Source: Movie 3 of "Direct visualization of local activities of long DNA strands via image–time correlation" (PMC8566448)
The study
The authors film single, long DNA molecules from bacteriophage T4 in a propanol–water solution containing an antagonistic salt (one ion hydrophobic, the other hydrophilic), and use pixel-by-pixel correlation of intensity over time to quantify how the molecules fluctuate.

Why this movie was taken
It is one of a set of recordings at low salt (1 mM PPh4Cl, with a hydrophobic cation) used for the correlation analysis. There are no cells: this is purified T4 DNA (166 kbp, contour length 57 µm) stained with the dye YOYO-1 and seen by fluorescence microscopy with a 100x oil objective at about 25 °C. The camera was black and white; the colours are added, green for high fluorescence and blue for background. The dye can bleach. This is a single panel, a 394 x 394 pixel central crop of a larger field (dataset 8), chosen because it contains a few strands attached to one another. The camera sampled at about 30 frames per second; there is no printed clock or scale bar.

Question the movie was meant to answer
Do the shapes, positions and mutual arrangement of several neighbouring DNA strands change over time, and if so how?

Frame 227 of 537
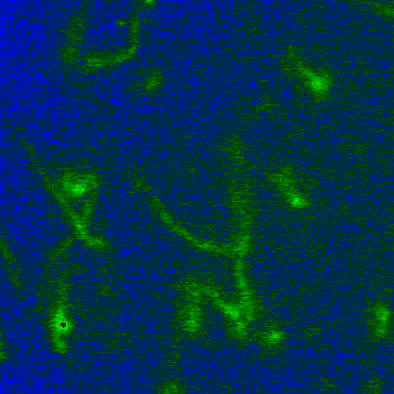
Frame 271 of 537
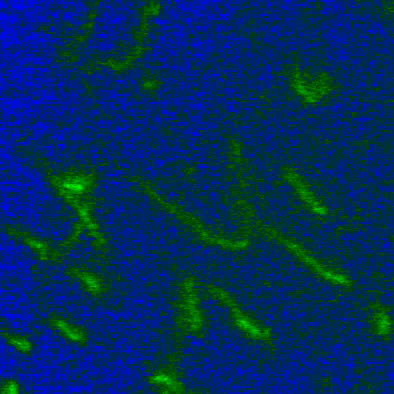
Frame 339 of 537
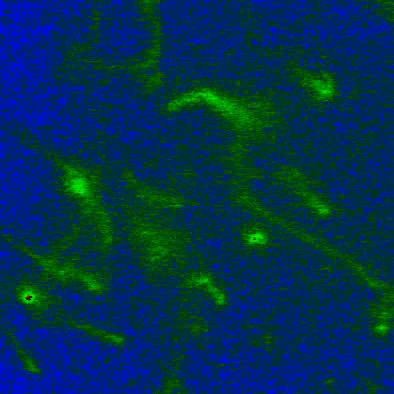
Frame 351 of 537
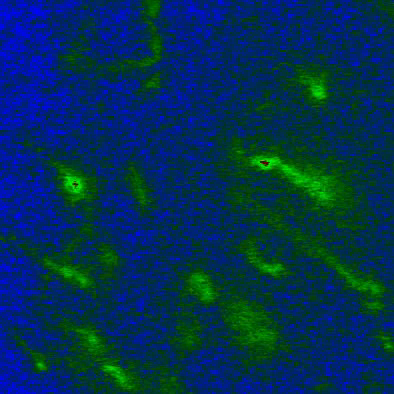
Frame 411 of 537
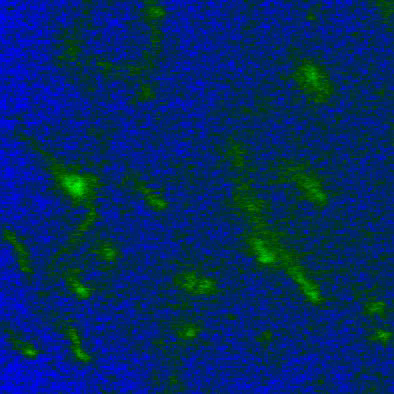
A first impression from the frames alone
The left limb of the inverted V also parts, leaving a held stub at each end. Seen: at 291-307 the left limb runs from the apex nearly straight down, not along the flow. By frame 322 it is replaced by an intense spot at the apex and a second spot near its lower end, with a gap between them. Both spots remain near those places to the end. The notes report only the right limb giving way. Inference: two persistent stubs on either side of a gap are cleaner evidence for a break within one doubly held chain than cases where a fragment drifts off, because slipping apart of two overlapping mobile molecules should not leave both ends in place. The limb's failure to follow the flow independently suggests that it was held at both ends.

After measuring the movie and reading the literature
A DNA strand held at both ends parts
An 8 µm stretch of dye-stained DNA, held at both ends, opens near its middle within one or two video frames, and the two parts draw back to separate spots that stay put for the rest of the film.

What cannot be settled comes first: the film does not show whether the limb was one DNA molecule, or what made it part. There is no end label and no light-dose control.

What is seen is clear. The left limb of the inverted V is a continuous strand about 50 px (8 µm) long in frames 230-313. Between frames 313 and 314 it opens near its middle. The gap spans y 300-314 at first and 294-326 five frames later, both edges moving outward, while the signal in the lower end box doubles. The drop is about eight times the usual variation; the one similar drop, at frame 224, is another strand moving away. No separate lower spot precedes it, and both spots last to the end. A faint strand behind the limb explains what remains in the gap.

The signal balance is weaker evidence than the reader hoped for. Total signal falls to 93%, which 15% of event-free windows match, and in fixed boxes the ends recover only about 71% of what the middle loses. This neither proves nor excludes conservation.

Two fronts and two lasting stubs mean that a tensioned connection failed between its anchors. That is one event here, with the same pattern in two of three other movies opened: Movies 2 and 7. Movie 9 counts against: a single front runs from its upper end to one stub. It also shows that the kymograph can tell loss of an end from a mid-span parting.

A break within one molecule is the likelier reading, about 70%. The reader argued that slipping apart could not leave both ends in place, but two anchored molecules caught on each other would look the same. I found no bright joint at mid-limb before the event (0.3 ± 1.4 on a level of 43), though a small contact might be invisible. The cause is untested. YOYO staining with 365 nm light and no antioxidant that I found in the text makes light damage plausible, and others have filmed single YOYO-stained T4 molecules breaking under light.

The source paper does not mention this limb; for this movie it says strands are rearranged (Figs 2 and 7). It does show the same kind of event in Movie 7, Fig. 13 D, as a strand separating to two shorter strands. What is left as new is one more example, timed to a frame. The published axes imply about 15 frames per second in these files. This is a clean but ordinary case.

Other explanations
1. A joint between two molecules, each anchored at one end, gave way: about 25%. For: the paper calls these strands attached; strands lay over the limb earlier. The two-front recoil and lasting stubs are equally expected here, so the reader's argument that slipping cannot leave both ends in place holds only for unanchored molecules. Against: no excess brightness at mid-limb for frames 230-313, though a small contact could be too dim to see.
2. One anchor let go: about 2%. It predicts one front, as Movie 9 actually shows; here there are two.
3. Focus, bleaching or drift: under 2%. Onset takes one or two frames, spots sharpen, the static strand stays.
4. Lower spot is a separate molecule uncovered later: under 3%. No spot beforehand, and its box doubles as the middle halves.

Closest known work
- PMC8566448 (source, opened): nearest. Same sample and the same kind of event, Fig. 13 D. Left as new: a different limb, timed to one frame with a two-front kymograph.
- PMC5561226 (opened, passages read): real-time breakage of single T4 DNA with YOYO-1 as photosensitiser; two-step kinetics (nick, then second nick). Same DNA and dye. Differs: molecules in solution, 450-490 nm light, antioxidant present; no recoil between two anchors in the passages read.
- PMC3799460 (opened, passages read): beta-mercaptoethanol added to suppress photonicking of YOYO-stained DNA. Background.
- PMC5687005 (opened, passages read): photocleavage of immobilised YOYO-stained DNA as something to limit. Background.
- PMC6868158 (not opened, abstract opening): intercalating dyes often cause photo-induced breakage.

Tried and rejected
- The reader's refuters (earlier separate lower spot; gradual fade) did not hold.
- Node test for a joint: no excess, but insensitive to a small contact.
- Signal conservation: inconclusive (0.93; null SD 0.068; fixed-box balance 71%).
- Whole-field phase correlation gave a 3.6, -1.8 px shift; judged to come from moving strands because the static faint strand and a stationary spot on the right-limb kymograph stay put.
- Movie 9, first taken as possibly the same, has one front, so it is not counted as a repeat.
- Movie 7 first-drop detection picked frame 142 (brightness flicker); the opening was read from the kymograph.
- Recoil speed: too few frames for a fit.
- Literature searches for recoil of doubly held stained DNA found nothing closer.

